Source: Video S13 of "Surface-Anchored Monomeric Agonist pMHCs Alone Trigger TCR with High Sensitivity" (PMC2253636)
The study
The authors use artificial antigen-presenting surfaces (lipid bilayers, coated plastic) and real antigen-presenting cells to ask what is needed to trigger the T cell receptor (TCR) of mouse CD4+ T cells, including the role of the actin cytoskeleton.

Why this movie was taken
It is one of three related films of TCR crosslinking by antibody, with and without cytochalasin D, a drug that depolymerises actin. Primed AD10 TCR-transgenic mouse T cells, not pretreated with drug, sit on poly-L-lysine-coated cover glass in a flow chamber. They are incubated with KJ25 (biotinylated antibody to TCR Vβ3; 10 min in the companion films), then 10 µg/ml streptavidin, which crosslinks the antibody, is introduced together with 10 µM cytochalasin D. Pseudocolour shows intracellular calcium (fura-2, 340/380 nm ratio); no colour key is printed, but blue is presumably low and red high. Single panel; no clock, scale bar or mark of reagent addition. Playback is 50 times real time; the methods give 5 s between frames for calcium imaging.

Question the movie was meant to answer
Does calcium in the T cells change during antibody incubation and after streptavidin and cytochalasin D are added together, and if so, when and in which cells?

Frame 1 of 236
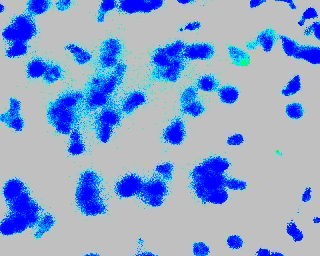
These are primed CD4+ T cells resting on poly-L-lysine, singly or in clumps, each carrying the AD10 receptor, whose Vβ3 chain is the target of KJ25. In T cells generally, receptor engagement lets Lck phosphorylate the CD3 and ζ tails. ZAP-70 and LAT then activate PLCγ1, and the IP3 it makes empties ER calcium stores, after which STIM opens Orai channels and calcium flows in. Fura-2 reports the end of that chain. KJ25 alone can at most pair receptors; streptavidin, by bridging the biotins, should gather them into larger clusters. Because cytochalasin D arrives with it, the experiment asks whether such clustering can start the calcium signal while cortical actin is being dismantled, although the drug probably needs some time to act.

For now the population is at rest: nearly every cell, isolated or clumped, has a low ratio, so adhesion to the charged glass and contact with neighbours are not driving sustained signalling. One elongated cell has a moderately raised ratio concentrated at one end; it may be spontaneously active or unhealthy, or simply weakly loaded with dye. The slightly higher, speckled ratios at cell margins are probably noise where dye is thin, not local calcium entry. With no mark of reagent addition, I take this as the baseline or early antibody phase.

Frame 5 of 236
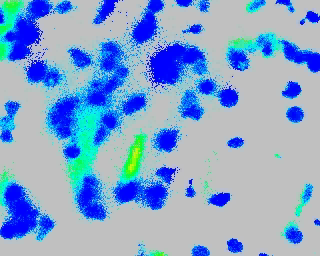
Fluid has probably started to flow through the chamber, most likely bringing in KJ25, and the attached T cells have not answered with calcium. Between frames 3 and 4 (about 15 s in), the large clump at lower right detached and a few smaller cells appeared near its place, while elongated high-ratio streaks crossed the field. These streaks are probably loose cells in transit: fura-2's two wavelengths are recorded one after the other, so a moving cell yields falsely high and falsely low ratios, which also fits the abrupt, very low patches over the central clumps.

Cells that stayed attached remain low, so neither shear nor the first seconds of any antibody contact empties their stores. That is too early to judge KJ25, but with 10 min of antibody expected, streptavidin and cytochalasin D are probably still to come. The elongated cell keeps its raised end through frame 4; its sudden low ratio at frame 5, beside a passing streak, is probably the same artefact and not a fall in calcium.

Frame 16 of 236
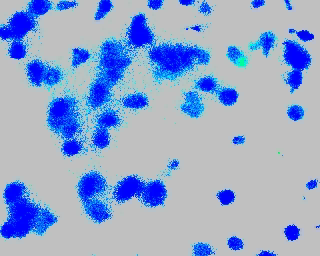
The T cells are still not signalling through calcium: over about 55 s (to roughly 75 s of film), attached cells stay low, alone or in clumps. If KJ25 is already bound, pairing Vβ3 receptors has not driven a visible PLCγ1-IP3 response, but antibody arrival is unmarked, so this may still be baseline.

The loose-cell reading gains support, because the high-ratio streaks shift or vanish from one frame to the next while the attached cells beneath them keep their low ratio. Flow also continues to strip weakly held cells: a round one attached since frame 1, between the central cells and the site of the lost clump, is gone by frame 7. A very low patch over the central cells at frame 12 vanished within a frame or two, too briefly for a real calcium fall.

Cells keep changing shape: an elongated one rounds up, and the group at upper right draws together. This probably reflects working cortical actin, suggesting cytochalasin D has not yet acted, although flow could contribute. One cell there keeps a raised ratio at one pole without spread, perhaps damage or sparse dye rather than triggering.

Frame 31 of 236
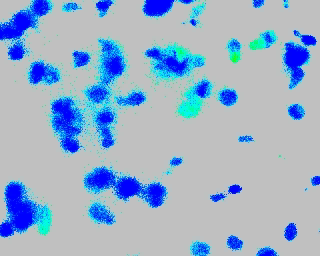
A few T cells have begun to raise cytosolic calcium, one at a time, while most stay at rest. In a cell right of centre the ratio steps from low to intermediate within about 15 s (frames 26-29) and then spreads through the cell body. Part of the large central clump rises from about frame 26, followed by a cell in the upper-right group. An edge cell of the lower-left clump is raised only at frame 31, so that one is tentative. These cells are attached and the rise persists, unlike the earlier streaks.

Such abrupt, scattered onsets suggest store release and Orai entry in individual cells, perhaps because bivalent KJ25 pairs enough receptors in the most sensitive ones. Spontaneous or contact-driven activity is also possible. Streptavidin would probably recruit more cells, more synchronously.

The raised "pole" noted earlier is better read as a second, touching cell, since calcium should equilibrate within one cell in seconds. Continued elongation and a large body leaving the central clump suggest intact actin.

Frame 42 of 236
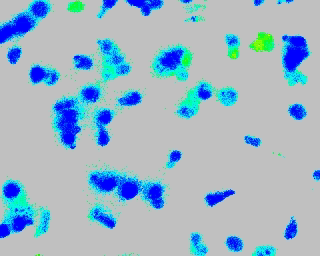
Individual T cells are now firing separate calcium transients, and some already return close to rest. The clearest is an isolated round cell right of centre: its ratio jumps from low to high within 10 s (frames 31-33), holds for about 25 s, then falls close to baseline by frame 42. It stays in place, so motion does not explain the signal, and with no touching neighbour, cell contact is not required. Such a course fits a burst of IP3-driven store release, perhaps with brief Orai entry, cleared by SERCA and plasma-membrane pumps.

Others differ: the lower cell of the right-hand clump peaks only briefly around frame 35, a small cell at the upper left rises and stays raised, and both members of the upper-right pair are high by frame 42. The lower-left edge cell confirms its tentative rise, then declines.

Most cells remain low, and onsets stay scattered. This probably reflects weak, intermittent signalling, from bivalent KJ25 or spontaneous, rather than streptavidin crosslinking.

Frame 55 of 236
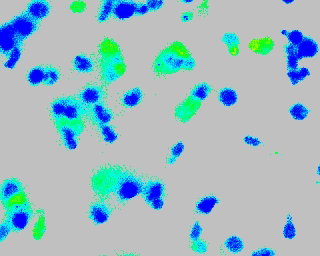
The T cells are still signalling as individuals, but more of them have joined in, and several rise almost together. Between frames 51 and 53 (about 10 s) the ratio steps up in the left member of the lower central clump, in part of the left-central clump, in the upper-central cluster and in the elongated cell beside the lower-left clump. This near-coincidence could mean bound KJ25 has reached an effective level, or it could be chance. I would not call it streptavidin crosslinking, because most cells, including directly touching neighbours, stay low.

The isolated round cell right of centre settles to baseline by about frame 46 and stays there, so its calcium source shut off. The upper-right pair instead stays high, which probably needs continued Orai entry. New responders lie mostly in clumps, but the isolated lower-right cell also gives a brief pulse peaking near frame 47, and the upper-left and far-right clumps stay low. Contact is therefore neither necessary nor sufficient.

A tailed cell at lower right shortens and the far-right clump rearranges, consistent with actin still working.

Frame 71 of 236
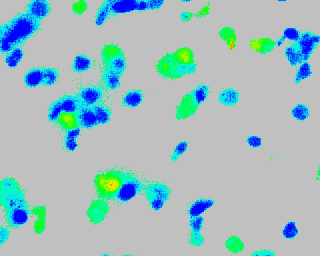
The T cells keep being recruited one by one, and some now show pulsed rather than all-or-none signalling. The isolated far-right cell is low at frame 60, high at 63 and back near rest within about 40 s, while the elongated cell beside the lower-left clump dips around frame 63 and recovers by 66. Such pulses suggest intermittent IP3-driven release, cleared by SERCA and membrane pumps. Elsewhere calcium builds for over a minute, as in the left member of the lower central clump and the upper-central cluster, probably with Orai entry.

The isolated cell at lower right flickers, peaking briefly near frames 63, 68 and 71, and the one right of centre starts a slow second rise, so contact is again not required. The upper-left clump responds briefly too.

Onsets remain staggered and many cells stay low, so bivalent KJ25 still seems likelier than streptavidin, though spontaneous activity is not excluded. A far-right clump cell extends a process toward a signalling neighbour, suggesting working actin.

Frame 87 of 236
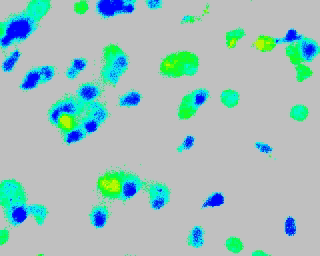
Several T cells are now repeating their calcium signals, at different tempos. The isolated lower-right cell spikes at about frame 73, rests at 76-79, then spikes again at 80, 84 and 87, only 15-20 s apart and barely resolved at this frame rate. The isolated far-right cell, low since its earlier pulse, fires again by frame 82, about 100 s later, and the upper cell of the upper-left clump rises near 74 and again by 87. In Jurkat T cells, slow antibody-driven oscillations depend on Orai entry and store refilling, while faster bursts come from IP3 receptors when entry is weak (PMC10641176); both may occur here. Two cells of the far-right clump also join in, so it is no longer silent.

Other cells switch off: the cell below the lower central clump returns to rest by about frame 79, while its brighter neighbour stays high. With rises and falls unsynchronised, I still favour KJ25 alone or spontaneous signalling over streptavidin, although about half of the distinguishable cells are now above rest.

A low-calcium cell at lower right breaks from its partners and moves off trailing a tail, suggesting cytochalasin D has not disabled actin.

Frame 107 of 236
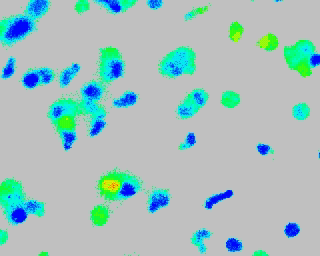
The T cells keep cycling calcium independently, with stops and starts roughly balancing. The isolated lower-right cell goes from raised to rest by frame 100, and the isolated far-right cell drops by 94. The upper-central cluster and the lower cell of the pair below it also decline, so release and Orai entry have probably weakened there. Conversely, the cell below the lower central clump, which had switched off, rises again between frames 90 and 94 and stays up. Its neighbour in that clump climbs slowly to the highest ratio there, suggesting sustained entry. Such opposite trends side by side argue against a shared stimulus, so bivalent KJ25 or spontaneous activity still fits best. If KJ25 arrived around frame 4, ten minutes would end near frame 124.

Low-calcium cells remain motile: one at lower right stretches into a rod, the left-central clump opens, and the process in the far-right clump loses its link to its signalling neighbour by frame 100. This probably reflects working actin.

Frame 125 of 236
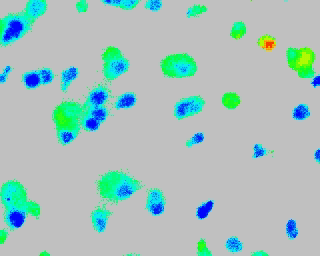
The T cells are still turning calcium signals on and off separately, with no population-wide step to suggest that streptavidin has crosslinked the receptors. The left member of the lower central clump, which I had linked to sustained entry, fades gradually from frame 113 to 122. The cell below it drops too, mostly by 113, so IP3 release and Orai entry have probably weakened in both while pumps clear calcium. Over the same period, the far-right clump rises by 110, the left part of the upper-central cluster by 116, and the right member of the upper-right pair climbs while its partner weakens, becoming very high by 124-125. The round cell right of centre completes a slow rise that began near frame 66 and peaks around 121.

About half of the distinguishable cells remain low around the estimated ten-minute mark, which suggests KJ25 alone gives at most patchy signalling.

At lower right, the low-calcium rod shortens by 113 while a round neighbour elongates by 125, so cells still remodel, probably with working actin.

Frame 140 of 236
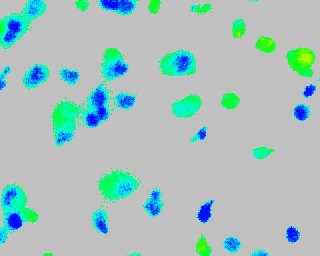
The T cells are still firing separately, even past the ten-minute mark I estimated. Either streptavidin is late or my guess about when KJ25 arrived is wrong. An early, weak response to crosslinking cannot be excluded.

The right member of the upper-right pair stays very high until about frame 132, then falls steadily to the moderate level of its partner by 140, as expected when IP3 and Orai entry decline and pumps take over. New responders include a small tailed cell on the right, which steps up between frames 130 and 133 and holds, and a cell at the upper edge, raised from about 130. The isolated lower-right cell is active again until about 138, and the left pair rises only briefly, around 135-137. The elongated central cell climbs more slowly, while the upper-central cluster and the cell below the lower central clump weaken.

Low-calcium cells still change shape: the lower-right rod shortens while keeping a tail. I see no general rounding that would suggest cytochalasin D has acted.

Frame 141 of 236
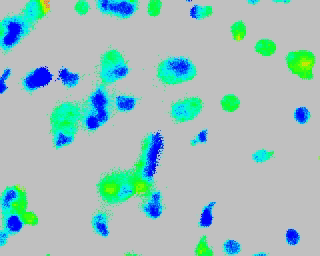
Fluid is probably flowing through the chamber again, and this is the best candidate so far for streptavidin and cytochalasin D arriving together. Within one 5 s interval a long streak appears above the lower central clump, with a low-ratio side and a raised-ratio side. A single cell could not sustain such a calcium split, so this is probably a loose cell carried past between the two fura-2 exposures. A small low-ratio cell just below the far-right clump also disappears, probably washed away. The previous such disturbance came about 11 min earlier, which fits KJ25 arriving then and suggests my ten-minute estimate was only slightly early.

The attached T cells have not answered together: most low cells stay low and most raised cells stay moderate. New high spots in the lower central and lower-left clumps are tentative, since passing cells or a small field shift could create them. Crosslinking and actin loss would both need longer to show.

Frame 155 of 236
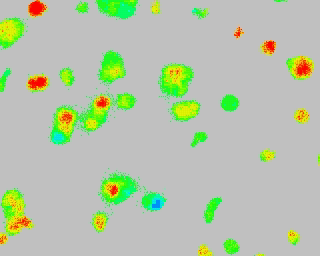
The T cells now raise calcium almost together, the first population-wide response and the one expected if streptavidin has clustered KJ25-bound receptors. Streaks continue to cross the cells after frame 141. The isolated far-right cell begins to rise at 146, many others by 150, and late responders such as the left pair by 152-153, roughly 25-60 s after the disturbance began. Clearly raised cells go from about a third to all those distinguishable between 148 and 153. That lag probably covers mixing, crosslinking and the PLCγ1-IP3 cascade, with store release then sustained by Orai entry.

Long-quiet cells, isolated or clumped, join in, so neither prior activity nor contact is needed. Staggered onsets and the only slight rise in the round cell right of centre argue against a purely optical shift. The lower cell of the left-central clump and the one beside the lower central clump respond weakly.

Cytochalasin D has not prevented initiation, but the lower-right cell remains elongated, so actin may be only partly disrupted; a drug effect on calcium is not excluded. Smaller cell outlines may reflect dimming 380-nm fura-2 rather than contraction.

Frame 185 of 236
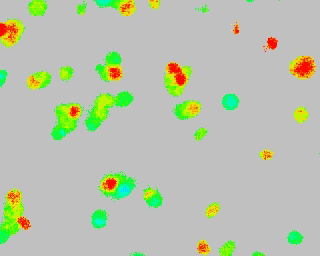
The T cells carry the crosslinking response to its peak and then begin to diverge, some sustaining calcium while others shut it down. The left-central clump, the upper-central cluster and the pair beneath it climb further until about frames 165-175, so streptavidin-clustered receptors probably still drive IP3 production and Orai entry. From about 175-180 the left-central clump, the elongated central cells, the left pair and the high cell at upper left decline. The cell below the lower central clump had already fallen by 165. The upper-right pair stays high, the upper-left clump keeps rising, and the far-right clump dips and recovers.

Meanwhile, the tailed cell right of centre loses its tail by about 165 and the lower-right elongated cell shortens by 175, its calcium rising. The round cell right of centre seems to push out a blunt lobe around 167-171 and is round again by 177, its calcium falling meanwhile. By about 180 most isolated cells are rounder and change outline less. The companion drug-free film shows no comparable rounding, so actin loss is the likelier cause, though raised calcium can itself round T cells (PMC4956410). Nothing here shows that the drug causes the calcium decline, which could equally be receptor desensitisation.

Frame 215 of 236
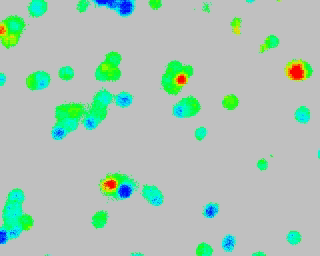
The T cells are now shutting down the crosslinking response across most of the population, presumably as calcium entry falls below what SERCA and membrane pumps remove. The decline is gradual and uneven over 150 s, and the population falls halfway from its peak by about frame 205, some 4.5 min after its half-rise. The central cells and the left member of the pair below the upper-central cluster sink steadily, the small lower-right cells reach very low ratios by about 200-205, and the upper-right pair, earlier sustained, falls between about 190 and 210. Many cells remain intermediate, so entry has not stopped completely everywhere.

A few cells hold out: the left member of the lower central clump, one cell of the upper-central cluster and the far-right clump. The round cell right of centre even rises slightly.

In other work cytochalasin D quickly cuts calcium entry at the immune synapse (PMC4956410), but soluble crosslinking need not depend on actin in that way. The companion film without drug fades too, halfway within about 3 min of its half-rise, so actin loss is not needed to explain the decline. Receptor internalisation or desensitisation is a likelier guess. Isolated cells stay round, fitting a drug effect on shape rather than on calcium.

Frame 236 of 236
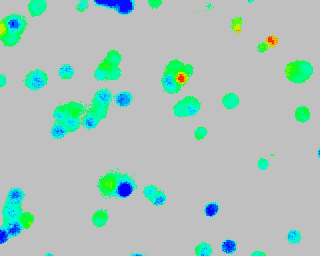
The T cells have now mostly come down from the crosslinking peak, including cells I listed as holding out. The far-right clump falls from very high to intermediate within about 50 s (by frame 225). The left member of the lower central clump drops mainly between frames 219 and 225, then drifts lower. The upper-left clump, left pair and round cell right of centre also decline, so calcium entry is probably failing even in sustained responders, leaving pumps to clear it.

Shutdown is not absolute: the population ends near its level just before the presumed addition, and most cells are still above their early resting ratio. One upper-central cell stays high, and the right member of the upper-right pair climbs again from about frame 222, so some cells can still release or admit calcium about 8 min after the presumed addition.

Overall, antibody alone accompanied unsynchronised transients, whereas the presumed joint addition preceded a near-synchronous rise that faded over minutes. Crosslinking evidently can start signalling with cytochalasin D present. Because the companion drug-free film rises and fades in the same way, the drug changed neither step obviously; desensitisation or receptor loss is the better guess for the fade.

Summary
TCR crosslinking activates PLCγ1; its product IP3 empties ER stores, and Orai entry then sustains calcium until pumps clear it. These steps are known from other work; fura-2 here shows only the calcium. The T cells rest at low calcium at first. A flow disturbance at about 15 s probably brings KJ25. From about 2 min (frame 26), single cells fire unsynchronised transients, some repeated; by frame 87 about half of the distinguishable cells are above rest, mostly at moderate levels. A second disturbance at about 11 min 40 s (frame 141) probably brings streptavidin and cytochalasin D. Within 25-60 s (frames 146-153) nearly all attached cells raise calcium almost together, peaking around 13.5-14.5 min (frames 165-175). Calcium then declines unevenly until the film ends at about 19.5 min, back near its level just before the addition but above rest in most cells. Isolated cells are rounder from about frame 180, which fits actin loss. The companion drug-free film shows a similar rise and fade without that rounding.

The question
Yes. During presumed antibody incubation, calcium changes cell by cell from about frame 26, without synchrony, until about half the cells are above rest (frames 42, 87 and 107). After the presumed joint addition (frame 141), nearly all cells rise by frame 153, including long-quiet, isolated and clumped ones. A few respond weakly, and the rise later fades (frames 175-236). The movie answers timing and breadth fairly clearly, but causation only partly, because addition times are inferred from flow and there is no film of drug without streptavidin. Because cells were not pretreated, actin was probably still partly intact at onset, so this film alone does not show that initiation is actin-independent. The companion film of cells pretreated with the drug for 1 h, which also rise together, makes that point better.

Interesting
1. Before presumed crosslinking, some cells pulse repeatedly: the isolated far-right cell about every 100 s, the isolated lower-right cell as often as every 15-20 s. Bivalent KJ25 may weakly trigger sensitive cells, or activity may be spontaneous. The pulses are clear, their cause uncertain. Test: monovalent Fab, isotype control and Src-kinase inhibition, imaged faster.

2. Shape and calcium come apart. The lower-right rod is still elongated when its calcium rises (frame 155) and round at the end, so triggering may outpace actin loss. Rounding probably reports the drug, since the drug-free companion lacks it, but the calcium fade probably does not: without drug the population falls halfway in about 3 min, against about 4.5 min here. The comparison is moderate, with one film of each. Test: image an F-actin reporter with calcium, with and without drug, and follow surface TCR to see whether receptor loss ends the signal.

3. Touching cells keep opposite calcium states, as in the lower central pair (frames 107 and 236). Signalling seems largely cell-autonomous, perhaps reflecting different receptor number, antibody access or dye loading. The contrast is clear, the cause a guess. Test: measure Vβ3 and bound streptavidin per cell, then add ionomycin to check dye response.

